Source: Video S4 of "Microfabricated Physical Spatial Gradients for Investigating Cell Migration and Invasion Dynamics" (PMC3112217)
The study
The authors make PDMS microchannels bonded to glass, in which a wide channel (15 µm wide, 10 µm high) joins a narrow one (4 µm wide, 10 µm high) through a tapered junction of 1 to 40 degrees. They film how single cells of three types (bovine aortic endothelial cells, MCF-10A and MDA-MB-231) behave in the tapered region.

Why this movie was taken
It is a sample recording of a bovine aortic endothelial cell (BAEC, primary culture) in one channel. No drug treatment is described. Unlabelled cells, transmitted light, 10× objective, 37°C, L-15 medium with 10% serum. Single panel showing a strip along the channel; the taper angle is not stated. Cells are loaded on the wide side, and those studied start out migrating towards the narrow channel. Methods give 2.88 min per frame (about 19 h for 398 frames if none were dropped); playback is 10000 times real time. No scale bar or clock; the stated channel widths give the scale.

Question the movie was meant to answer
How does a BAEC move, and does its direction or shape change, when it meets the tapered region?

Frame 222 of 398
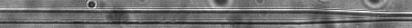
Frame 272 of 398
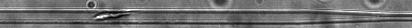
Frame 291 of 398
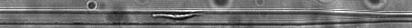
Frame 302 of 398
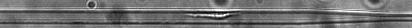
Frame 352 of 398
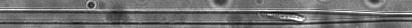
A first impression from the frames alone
The front advances almost like a clock while the rear is stick-slip, and taper entry does not slow it. Seen: across the sampled frames the tip advances by nearly equal steps, about 90 to 100 µm/h on the nominal 15 µm scale, with scatter of only about 10 to 20% per interval. The rear's interval speed varies about fourfold, nearly stopping at 295-302 and leaping at 302-307. The front keeps its pace whether the cell is short (about 45 µm, frame 307) or long (about 80 µm, frame 329), and also while it passes the start of wall convergence. Inference: protrusion speed is set locally, perhaps by actin assembly against a steady membrane load, and is largely uncoupled from tail release. This weakens the earlier reading in the notes that rear release frees the front. It also means the cell gave no graded warning before reversing, which looks more like a threshold switch than progressive slowing.

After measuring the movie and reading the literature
Front steadier than jerky tail, slowing before reversal
In one endothelial cell crawling along a narrowing channel, the front advanced more evenly than the jerky tail and mostly did not speed up after the tail let go, but it was not clock-like and it slowed shortly before the cell turned back.

Two tests that the claim needs came out against it or could not be run. Frame-by-frame tracking shows the front is not clock-like and slows before the reversal. Comparison across cells is impossible here: this is one cell, one taper entry and one reversal, and the other BAEC's front (S3) could not be tracked reliably.

The cell enters from the wide side, hugs the upper wall and trails a thin bright tail. At the first reader's coarse sampling the description repeats: the tip averages 98 µm/h, with 10-15% scatter between intervals, against 39-45% for the tail. In the largest event, between frames 305 and 306, the tail snaps forward about 34 µm while the tip takes an ordinary step.

At full time resolution, tip speed over six frames ranges from about 50 to 130 µm/h, beyond tracking noise. It had three slow spells before the taper, the clearest near frame 263 as the cell puts out side processes.

Does tail release free the front? The tip was faster afterwards in none of four tail episodes at two thresholds, and in one of three at a third. Against independence, it was faster during the episode near frame 292 at every threshold and near 275-276 at two. Statistically there is no link, and the test is not blind: an artificial coupling of 0.3 was always detected, 0.1 never. Strong coupling is excluded; weak coupling is not. Length dependence is unresolved.

Taper entry alone does not slow the front up to about frame 329, where the reader's window stops. Tip speed then falls from about 100 to 85 and 60 µm/h as the apparent gap narrows from 12 to 10 µm, and the front collapses at 338-340. 'No graded warning' is therefore too strong. Yet none of the three earlier slow spells was followed by reversal, so this slowing cannot be called a signal.

None of three other movies reproduces the full claim. S3 shows a jerky tail. The MCF-10A cell in S6 slows progressively, from about 90 to 0 µm/h over frames 25-57, and S5 slows visibly.

The source paper, with all five figures viewed, reports only centre-of-mass slowing and outcomes. A review already describes moving cells with an oscillating back that hardly affects the front. What remains new is one instance in a tapered channel. Seen: the front-tail contrast and late slowing. Untested: actin assembly, membrane load and a threshold switch.

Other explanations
1. Tail release frees the front. After-release rise in 0 of 4, 0 of 4 and 1 of 3 episodes; gain of 0.3 or more excluded. For it: concurrent rise at 292 (all thresholds) and at 275-276 (two thresholds), and the rise at 265 at one threshold. A weak or occasional effect remains. Likelihood 0.25.
2. Threshold switch without warning. For: the retraction takes 1-2 frames (338-340) and pace is kept to about 329. Against: the last four windows fall in order as the gap narrows. Equally, 0 of 3 earlier slow spells in the wide channel was followed by reversal, so slowing by itself is no specific warning. n = 1 reversal. Pure switch 0.2.
3. Slowing graded with gap, as in the paper's sigmoid. Fits S6; in this cell it fits only the last 6-10 frames. As a contribution, 0.4.
4. Artefact: a thin lamella lost against wall fringes. Possible in single frames (259-263, 337-338); cannot make the 25 px tail jump. As the main cause, 0.1.
5. Coarse sampling makes the front look regular: yes, in part (SD rises as windows shorten).

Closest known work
Nearest opened: PMC11062138 (review of 1D mesenchymal migration). Same: a moving state with an oscillating back (10-60 min), and the statement that rearward protrusions affect front motion only very little (citing Hennig 2020, Amiri 2023), with Doyle 2009 finding little reduction of protrusion from inefficient tail retraction. Differs: mostly MDA-MB-231 and other cells on adhesive lanes; I did not open the cited primary papers. It also reports shorter cells as faster, which my data do not establish. Left as new: only one instance in a BAEC in a closed tapered channel, with slowing late in the taper.
PMC3112217 (source, opened): centre-of-mass slowing and repolarization in tapers.
PMC10881163 (abstract only): fibroblasts show irregular, abrupt retraction of a narrow trailing edge; their fronts are described as transient.
PMC7153896 (abstract only): cells depolarize and reverse at the ends of short lanes.

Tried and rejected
Whole-frame median background with a fixed low threshold lost the tip in illumination shifts and the taper; replaced by a per-frame fitted background and thresholds 20-40. Threshold 20 still catches background near the taper and 40 sometimes drops the thin tail, so tail values are ranges and the number of tail episodes depends on threshold (3 or 4). Cross-correlation extremes (r -0.44 to -0.51, tail following tip by 10 frames) do not exceed circular-shift nulls. Automated front tracking in S3 rejected (opposite tip speeds at different thresholds); S6 tip values before frame 25 rejected because they follow the tracking window. Comparison across many cells, which the claim needs, could not be run: this is the only BAEC front I could track.

